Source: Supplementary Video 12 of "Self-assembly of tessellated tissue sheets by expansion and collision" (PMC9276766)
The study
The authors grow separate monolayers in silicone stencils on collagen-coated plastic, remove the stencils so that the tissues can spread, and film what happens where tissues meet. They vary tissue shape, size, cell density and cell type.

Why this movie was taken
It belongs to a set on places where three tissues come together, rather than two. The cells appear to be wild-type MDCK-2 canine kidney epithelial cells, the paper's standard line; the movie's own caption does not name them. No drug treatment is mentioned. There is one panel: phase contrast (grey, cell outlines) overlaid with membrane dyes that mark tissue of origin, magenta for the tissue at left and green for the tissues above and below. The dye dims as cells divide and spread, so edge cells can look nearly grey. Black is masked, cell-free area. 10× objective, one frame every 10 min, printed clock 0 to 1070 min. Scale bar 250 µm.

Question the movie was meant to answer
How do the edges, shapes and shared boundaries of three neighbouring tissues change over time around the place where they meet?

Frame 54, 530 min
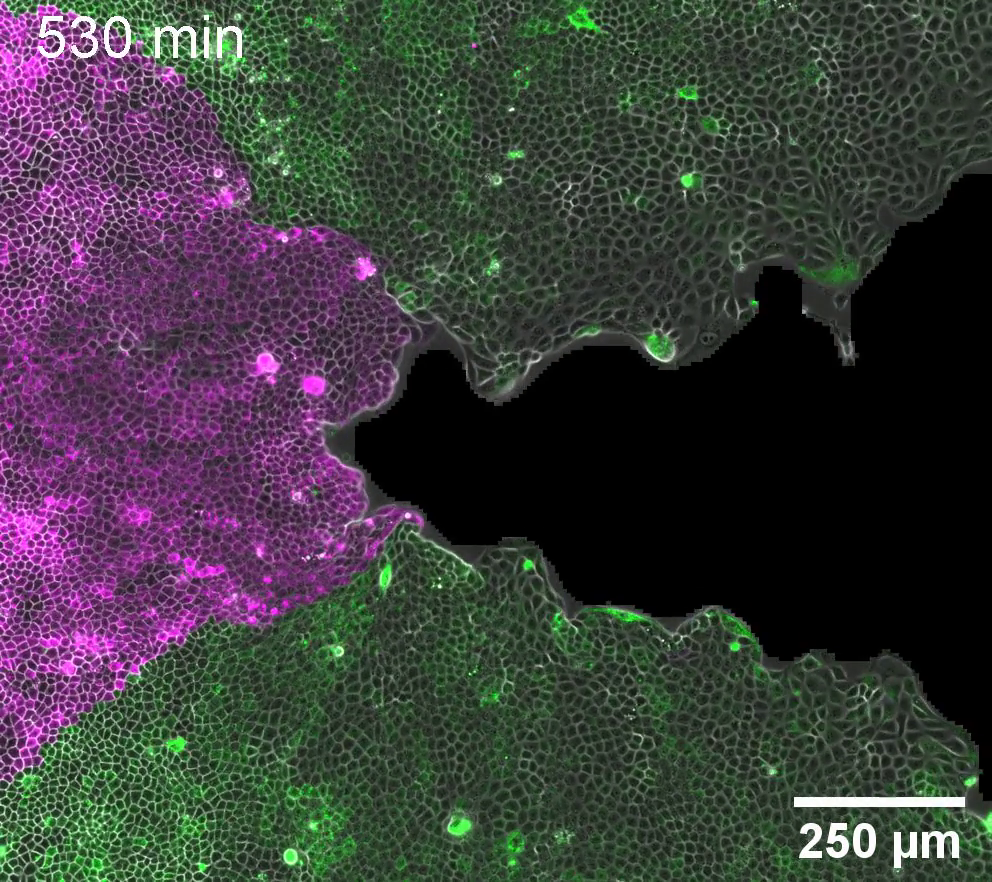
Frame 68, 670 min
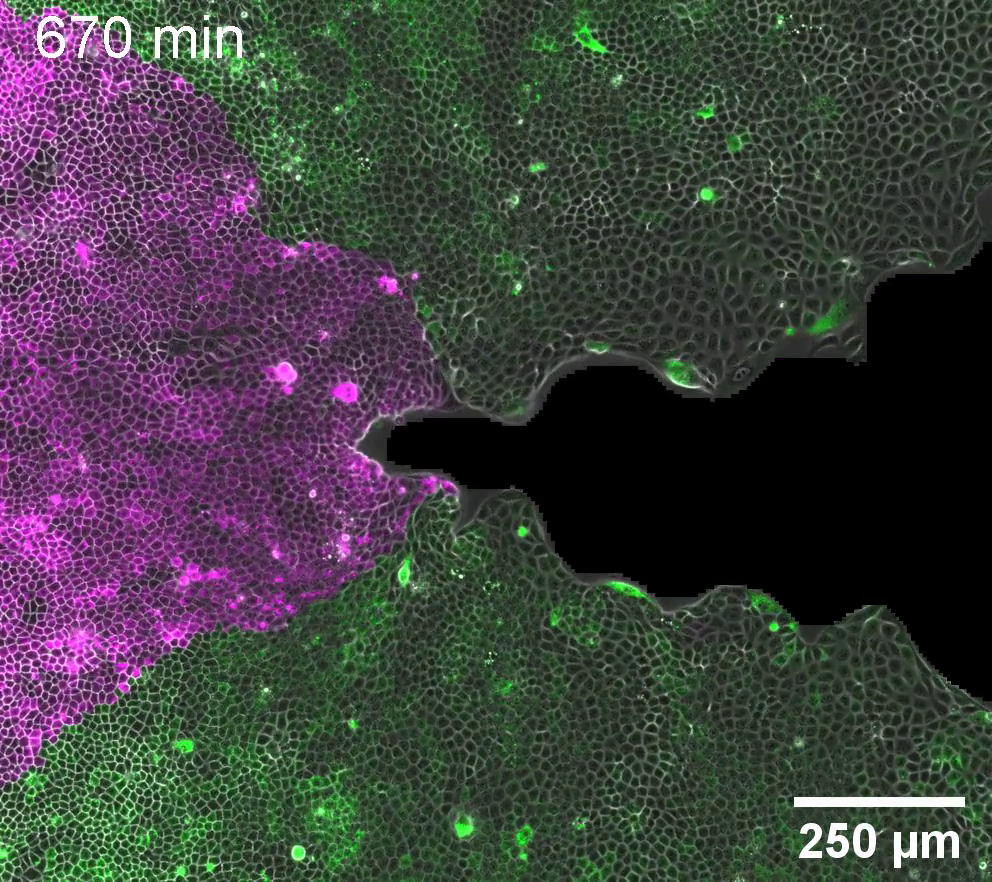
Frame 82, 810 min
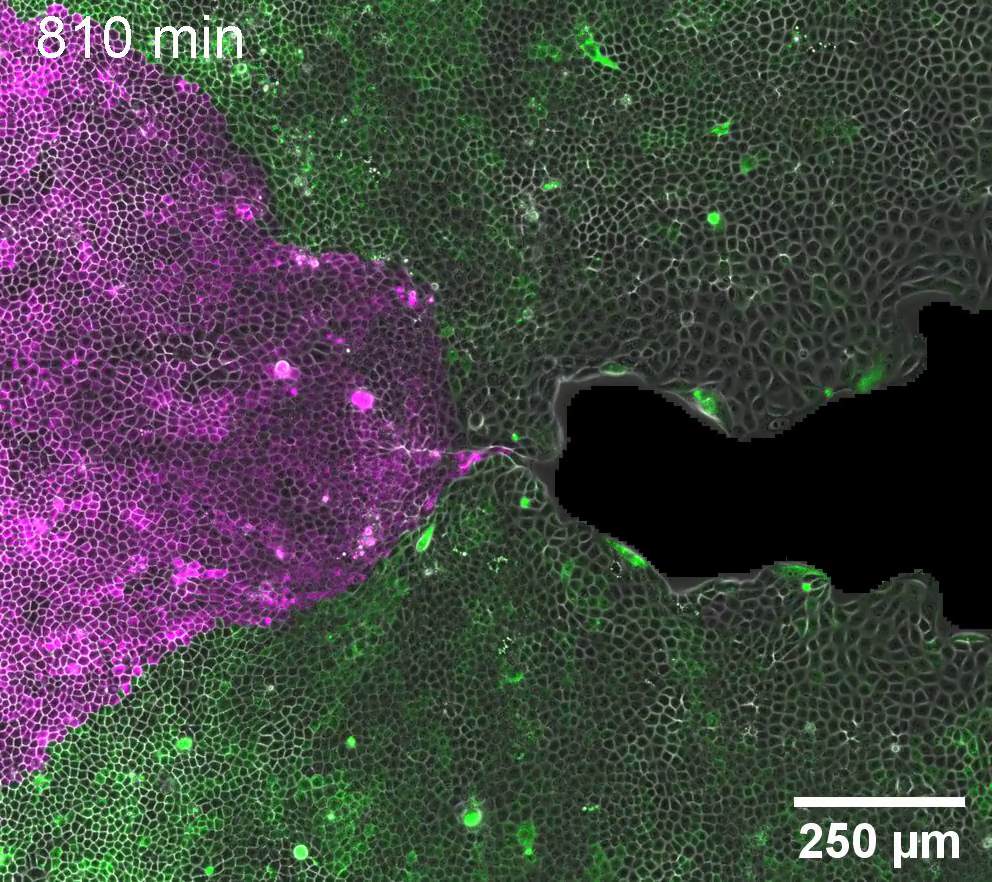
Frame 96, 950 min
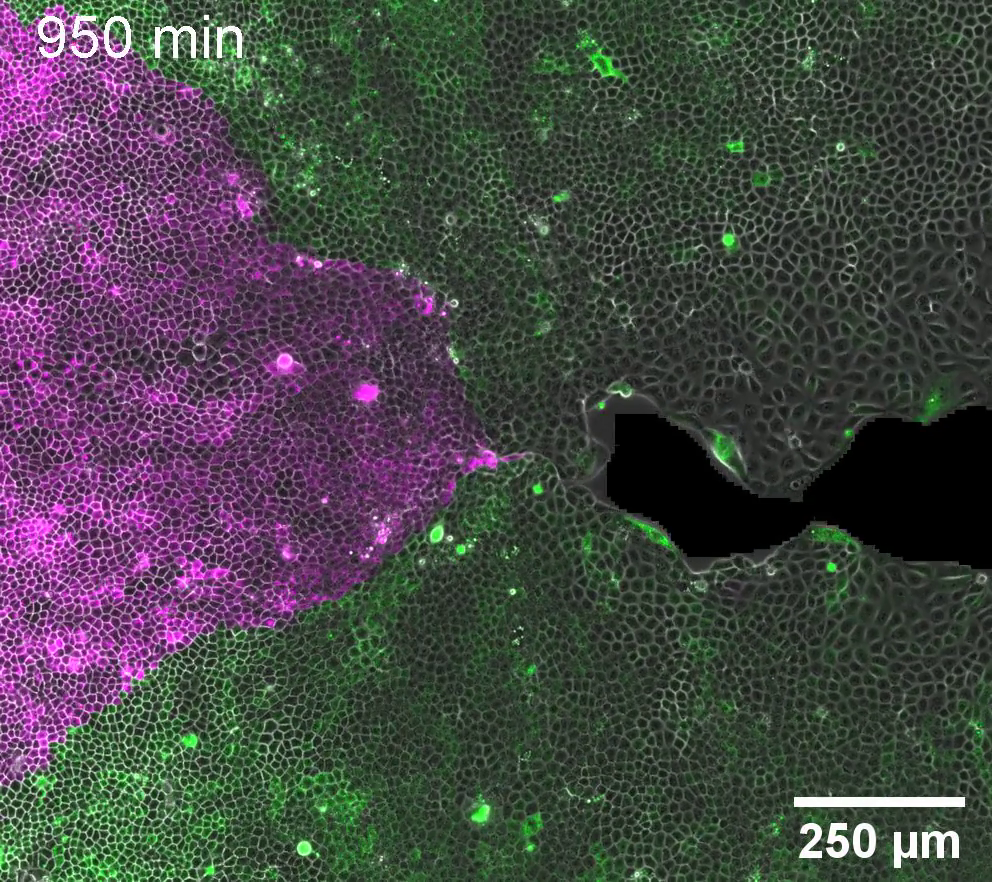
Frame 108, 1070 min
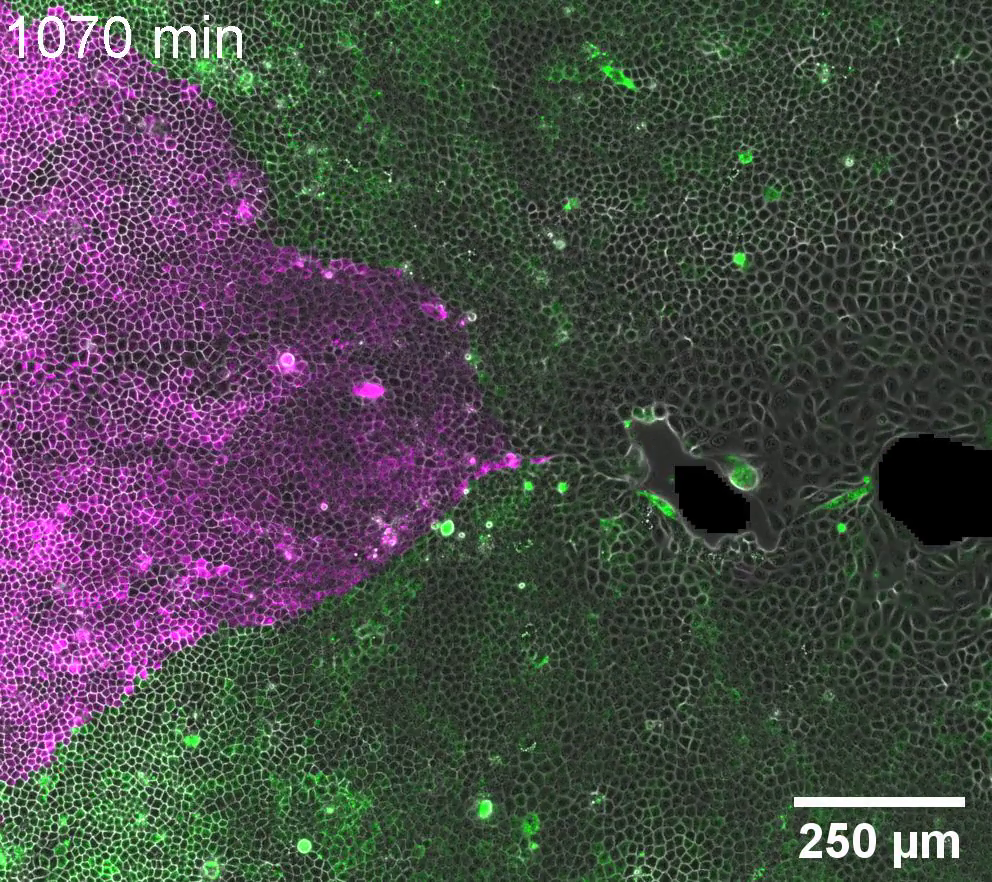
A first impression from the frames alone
A small dye-bright round body crosses the lower sheet several times faster than the cells around it. Seen: from about 850 min a compact, strongly dyed body appears in sampled frames at successive positions along a nearly straight path toward the tri-tissue junction. By eye it covers roughly 300 µm in 220 min, about 1-2 µm per min, with a pause near 970-1000 min. The marked lower-tissue cell near its endpoint moves only about 50 µm or less, so sheet flow cannot carry the body there. It ends beside that marked cell by 1070 min. Inference: it may be a rounded or extruded cell crawling over or under the monolayer, an individual cell escaping the coupled sheet, or loose debris. The notes treat the late lower sheet as coupled flow with no independent mover. The shared dye does not prove which tissue it came from.

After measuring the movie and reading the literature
Loose dyed specks probably drift across the sheets
A small brightly dyed body really does cross the lower cell sheet about ten times faster than the cells around it, but it is one of four such bodies, two green and two magenta, that all travel the same way at different times and over different tissues, so it is more likely loose material drifting over the sheets than a cell heading for the place where the tissues meet; what moves them was not tested.

What moves these bodies could not be tested: the data have no z-stack, viability dye, nuclear label or inert bead. What can be checked is the motion, and there the first reader is right. A compact, strongly green body about 13 µm across is one object in 41 of 41 frames (68-108). From frame 86 to 108 it covers about 307 µm in 220 min, with a pause at frames 98-101. It enters near the bottom edge at frame 68 and covers about 760 µm in all. Its median step is 19.7 µm per 10 min; the cells around it move about 1.5 µm. Sheet flow cannot carry it.

It is not alone. A smaller green body runs up the same corridor from frame 61, reaches the lower tissue's tip by frame 80, crosses the seam at frames 81-82 and comes to rest in the upper tissue's edge. Earlier, two small magenta bodies cross the green upper tissue at about 3 µm/min towards the top of the image.

All four of the four confirmed bodies go up and to the right. Fast spots as a population lean the same way: 30 of 31 green and 28 of 48 magenta three-frame moves fall in one quadrant, though a few bodies supply most of these and 20 magenta moves do not fit. In the one other testable movie, Video 11, no such stream was found. For the first body the junction simply lies along the shared direction. The second overshoots it and the magenta ones travel away from it.

I infer that these four are loose dyed cells or fragments carried over the tissue by slow drift or tilt, catching and releasing (about 70%). Their speed, 110-220 µm/h, is several times the paper's 29.4 µm/h edge speed, and no lamella is seen. Against this, the two green bodies do not step in time with each other and show no phase halo, although that test is uninformative. Active crawling stays possible. A z-stack, inert beads, or turning the dish through 180° would decide.

The text passages, Methods and Fig. 5 do not mention these bodies, nor do the supplement and review passages I searched; the supplementary figure images were not viewed. The nearest paper opened is HeLa cells wandering over a Vero monolayer (PMC9203807), with no shared direction. The practical point is small: in this movie, a speck of one dye over another tissue is not by itself evidence that cells mixed.

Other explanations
1. Living cell or cell-like body actively crawling over or under the sheet, with a shared cue (about 22%). For: stop-and-go steps, lasting persistence (velocity autocorrelation 0.5-0.7 over 5 frames), unsynchronised B1 and B2. Against: one direction for 4 of 4 bodies of two dyes; several times MDCK edge speed; no lamella.
2. A cell moving within the sheet by swapping neighbours (about 4%). Against: steps up to 52 µm in 10 min, several cell widths, with no visible wake in the outlines.
3. Attraction to the three-tissue junction (about 2%). Against: of 4 bodies, B2 overshoots it and M1 and M2 move away; only B1 ends near it.
4. Several bodies seen in turn, the reader's own refuter (about 1%). Against: B1 is in 41 of 41 frames at steady size. Other bodies exist but on their own tracks.
5. Stage shift, sheet flow or repeated frames (about 1%). Against: neighbouring cells and stationary bright cells move only a few µm per frame.

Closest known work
PMC9203807 (opened by search words): HeLa cells seeded on a confluent Vero monolayer, followed for 24 h; they migrate over it, with directness below 0.5 taken as free migration. Same: individual bodies moving over an epithelial sheet. Differs: added cancer cells and wandering paths; here dyed bodies move fairly straight and share a direction. What is left as new is only the presence of 4 such bodies in this movie.
PMC9276766 (source, opened): same sheets and dyes; the bodies are not mentioned in what I read.
PMC6706139 (search result only, not opened): notes that suspension cells float out of view in live imaging; no epithelial sheet.
PMC5345014 (abstract only): apical extrusion of RasV12 cells; no later travel in the abstract.

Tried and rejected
Following B1 backwards by nearest neighbour jumped onto a stationary cell at (209,866) before frame 69; that part was discarded. Test for synchronous, stage-driven jerks: negative. Phase-halo test for height: uninformative, since a stationary body looks the same and chroma compression leaves square marks. One chain search returned nothing and was rewritten; its magenta null was high (8-15 against 19 chains), so only the 2 magenta tracks seen by eye are counted. A magenta chain at frames 23-54 looked like tissue-edge material and was rejected. A possible further magenta body at top left was partly hidden by the clock and is not counted. The fastest Video 11 candidate could not be seen as one moving body.

